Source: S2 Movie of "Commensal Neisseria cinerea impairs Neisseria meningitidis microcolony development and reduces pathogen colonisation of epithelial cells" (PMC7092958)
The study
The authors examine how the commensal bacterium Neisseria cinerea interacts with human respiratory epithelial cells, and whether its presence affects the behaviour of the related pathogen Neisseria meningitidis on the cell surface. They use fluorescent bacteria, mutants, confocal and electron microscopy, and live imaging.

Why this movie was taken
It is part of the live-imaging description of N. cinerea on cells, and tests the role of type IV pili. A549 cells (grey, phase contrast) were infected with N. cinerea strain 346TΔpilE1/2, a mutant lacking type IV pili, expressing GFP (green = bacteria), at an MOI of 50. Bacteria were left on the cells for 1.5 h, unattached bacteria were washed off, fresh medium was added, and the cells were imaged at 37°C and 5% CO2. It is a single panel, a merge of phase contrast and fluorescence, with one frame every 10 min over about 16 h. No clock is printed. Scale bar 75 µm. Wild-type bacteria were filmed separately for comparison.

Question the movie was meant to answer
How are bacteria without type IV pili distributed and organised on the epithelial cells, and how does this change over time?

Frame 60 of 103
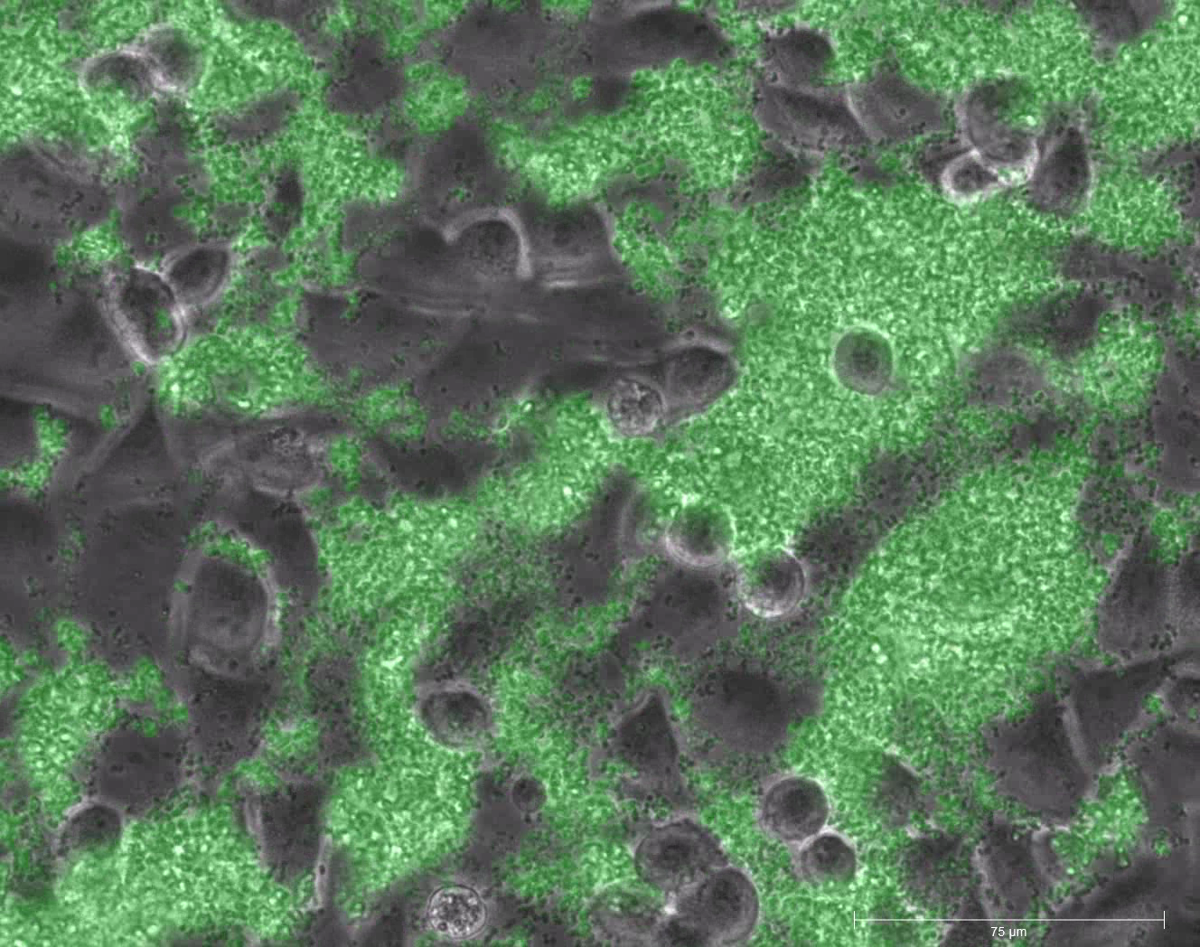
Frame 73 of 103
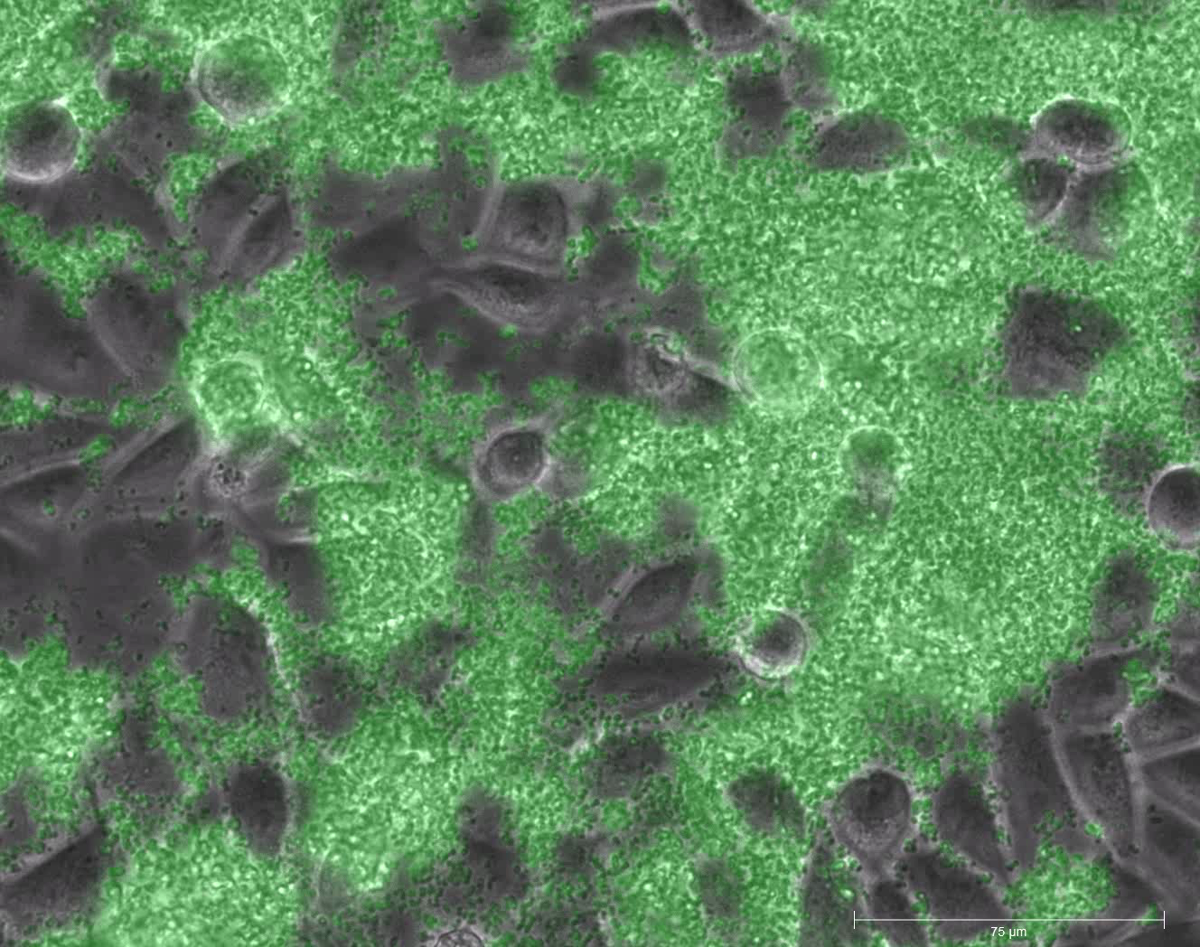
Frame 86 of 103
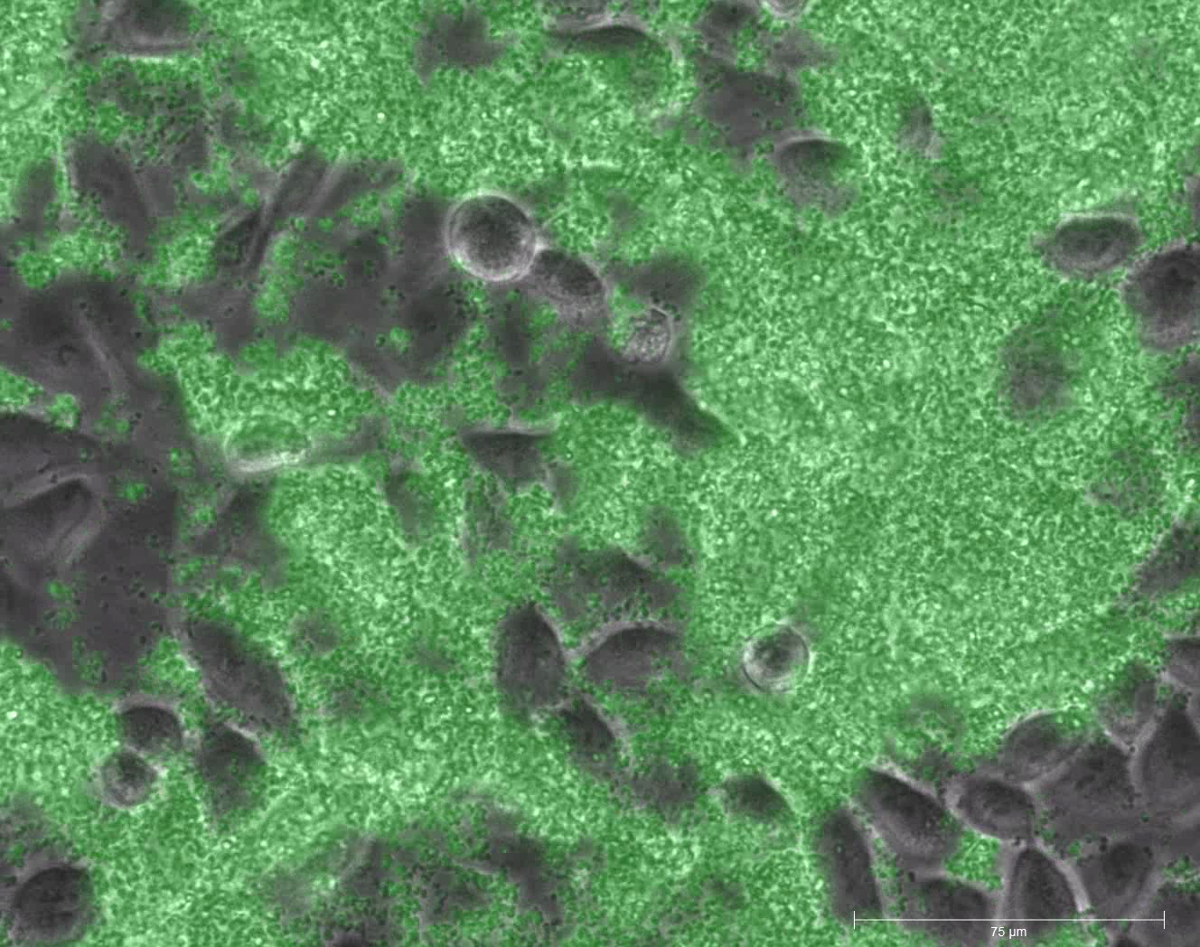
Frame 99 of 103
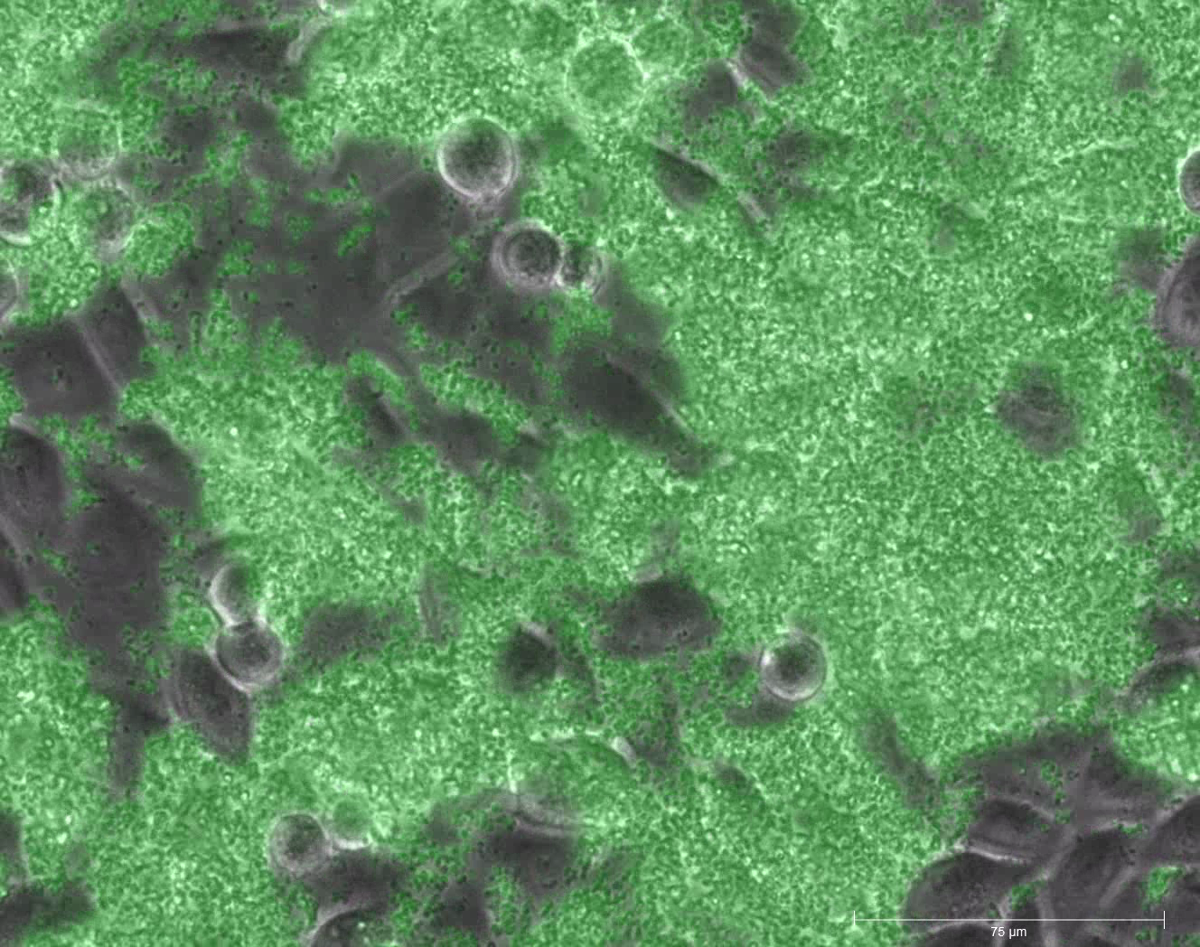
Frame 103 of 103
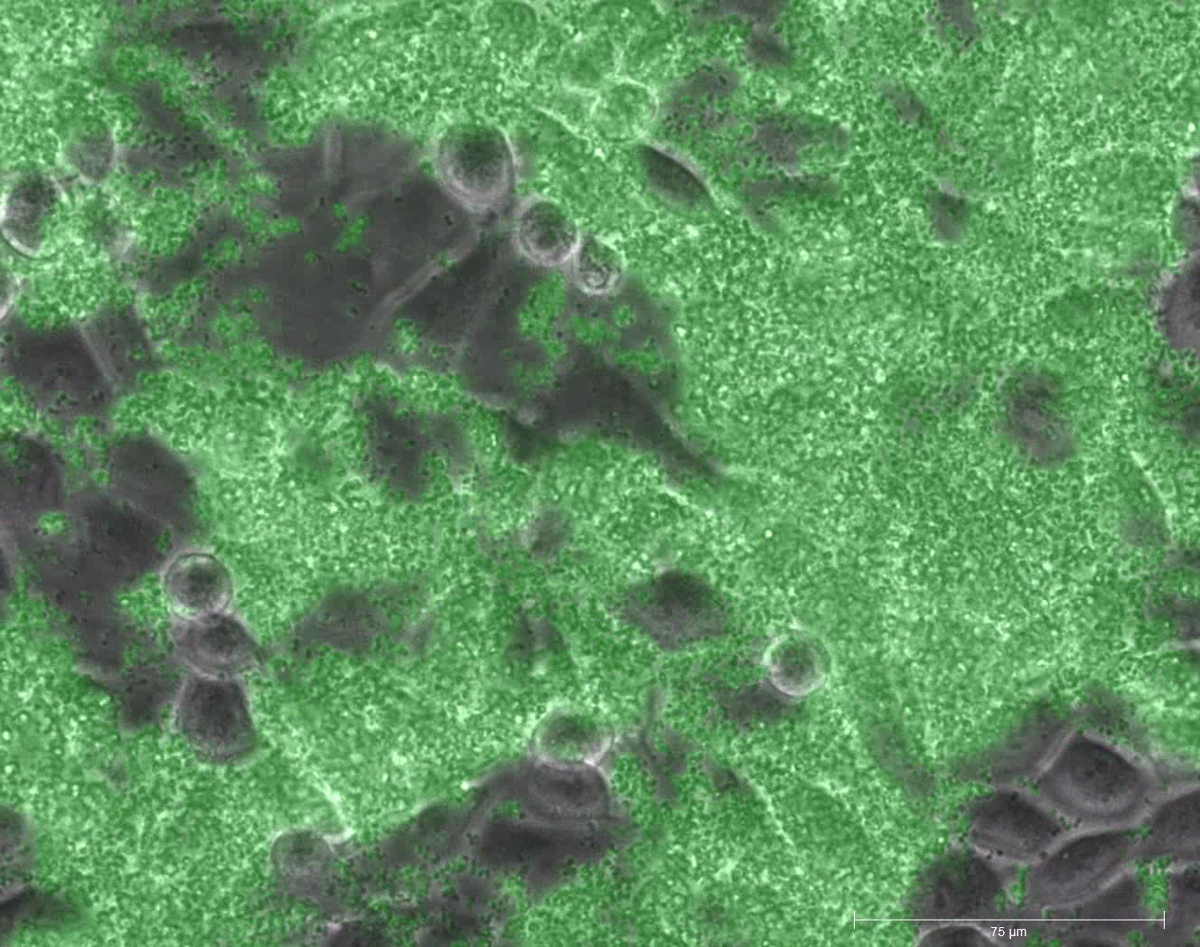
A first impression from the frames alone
Covered host cells may divide into one bacteria-rich and one nearly bare daughter. Seen: the left cell is a round dome veiled by GFP bacteria at frame 94. At frames 97-99 it appears as two adjoining outlines, one dark and almost free of bacteria, the other GFP-covered. The second cell is a covered dome at frame 100 and by frame 103 shows a covered outline beside a nearly bare one. Known: the host surface is remodelled at cytokinesis and new membrane is exposed. Inference: a loosely cohesive pilus-less mat could slide or be partitioned unevenly, so mitosis could create clean host surface and help explain patchy coverage. The upper-left pair at frame 76 seems to keep bacteria on both daughters, so this is not universal. The second outline could also be a bare neighbour, or a daughter that bulges above the lawn and out of the fluorescence focus.

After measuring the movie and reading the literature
Dividing host cells often look unevenly coated
In 4 of 7 human lung cell divisions picked by eye among a lawn of bacteria, one daughter looked clearly greener than the other, but flat images cannot show whether bacteria were shared out unevenly on the cell surface or simply lay above, below or beside one daughter.

The decisive tests, height and true bacterial load on each daughter, cannot be run on these single-plane movies. What follows separates what is seen from what is guessed.

Seen: human A549 cells divide among a spreading lawn of the pilus-less commensal, and some sister pairs differ sharply in green. The left cell rounds, furrows at frame 95 and gives daughters at 56 and 15. The centre cell gives 34 and -1 at frame 103, but is only a probable division because the movie ends and a bare neighbour touches it. Of seven divisions picked by eye, four were uneven and three even; leaving out the reader's two picks, two of five were uneven. In S3, with the same mutant, one of two was uneven, and stayed so for seventy minutes. The wild-type movie has no lawn and cannot test it.

Is this more than patchiness? Random disc pairs in the same frames differ as much in 23% of cases, and in 47% when one disc is dark. With so few hand-picked divisions, an excess is not established.

Why might one daughter be greener? I favour position and depth relative to the lawn, at about 55%. In four of five uneven divisions the facing half of the parent was already greener, and the greener daughter had denser lawn beside it in seven of eight divisions, with one tie. One pair became even within forty minutes. But the size of the difference within pairs is not predicted by nearby lawn (r = 0.25) or farther lawn (r = -0.30), and in three of the five uneven divisions the farther lawn was denser on the bare side. The left parent was evenly veiled before an uneven split, and the upper-left parent was unevenly veiled before an even one. Depth alone may therefore carry much of the effect, about 25%.

True unequal partition stays at about 15%. Signal did vanish from the site of the central bare daughter, 68 to 1 in forty minutes, yet at the left site the loss began at rounding, before the furrow. Nothing shows that bacteria were attached to either daughter, and the saturated, block-compressed overlay prevents counting.

The paper's text passages, Figs 3, 4 and 8 and S1 Table do not report it. The nearest paper opened, PMC2535564, describes unequal or chance sharing of engulfed yeast and beads between daughters. What would be new is the same for bacteria outside an epithelial cell. Confocal stacks with a membrane marker, over many unselected divisions, are needed.

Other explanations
1. Focus or height alone (about 25%): a tall daughter bulges out of the lawn plane. For: smooth, unresolved green; single plane; lawn does not predict the size of the difference. Against: S3a keeps its contrast for 70 min while the bare daughter elongates. Not testable without z.
2. Uneven partition of surface-attached bacteria or clean membrane at cytokinesis (about 15%). For: E1; S3a persistence; signal at E2's lower daughter site falls 68, 57, 48, 31, 1 over f98-102, so signal is lost there, though this does not show bacteria left the membrane. Against: loss starts at rounding, before the furrow (E1 left site 68 at f85, 37 at f92); 3 of 7 are even; E5 equalises; the rate is not clearly above chance.
3. Bare outline is a pre-existing neighbour (about 5%): excluded for E1 and S3a, where one round cell is seen splitting; open for E2.
Display and compression alone do not make whole-cell gaps of 31-44 units, but prevent counting.

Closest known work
Nearest, PMC2535564 (passages read): dividing macrophage-like cells share engulfed yeast or beads; one daughter may be clean; beads follow chance, some yeasts are more unequal. Same: uneven microbe load between daughters. Differs: intracellular and countable. Left as new, if real: extracellular bacteria in a lawn on epithelium.
PMC10117878 (passages read): an E. coli fimH mutant colonises renal cells as a monolayer; its daughters are bacterial.
PMC7092958 (source, opened): same movie, host division not reported.
PMC4252111 (abstract only): gonococci distort host mitosis; nothing seen on load per daughter.
Ten title/abstract searches gave no closer paper.

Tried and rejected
Weakened my own earlier lawn-position argument: r = 0.85 pooled 20 non-independent measurements; with one time point per division it is 0.82 (S2) or 0.81 (with S3a), and within pairs only 0.30 or 0.25, with far ring -0.15 or -0.30. The static lawn map before rounding does not predict daughter green (r = -0.13). Random-pair control shows ordinary patchiness often gives such differences. Rejected the upper-left pair (E3) as both daughters keeping their cover (23-29, surrounding lawn 43-55). Rejected persistence as a rule (E5). Circles were hand-placed.

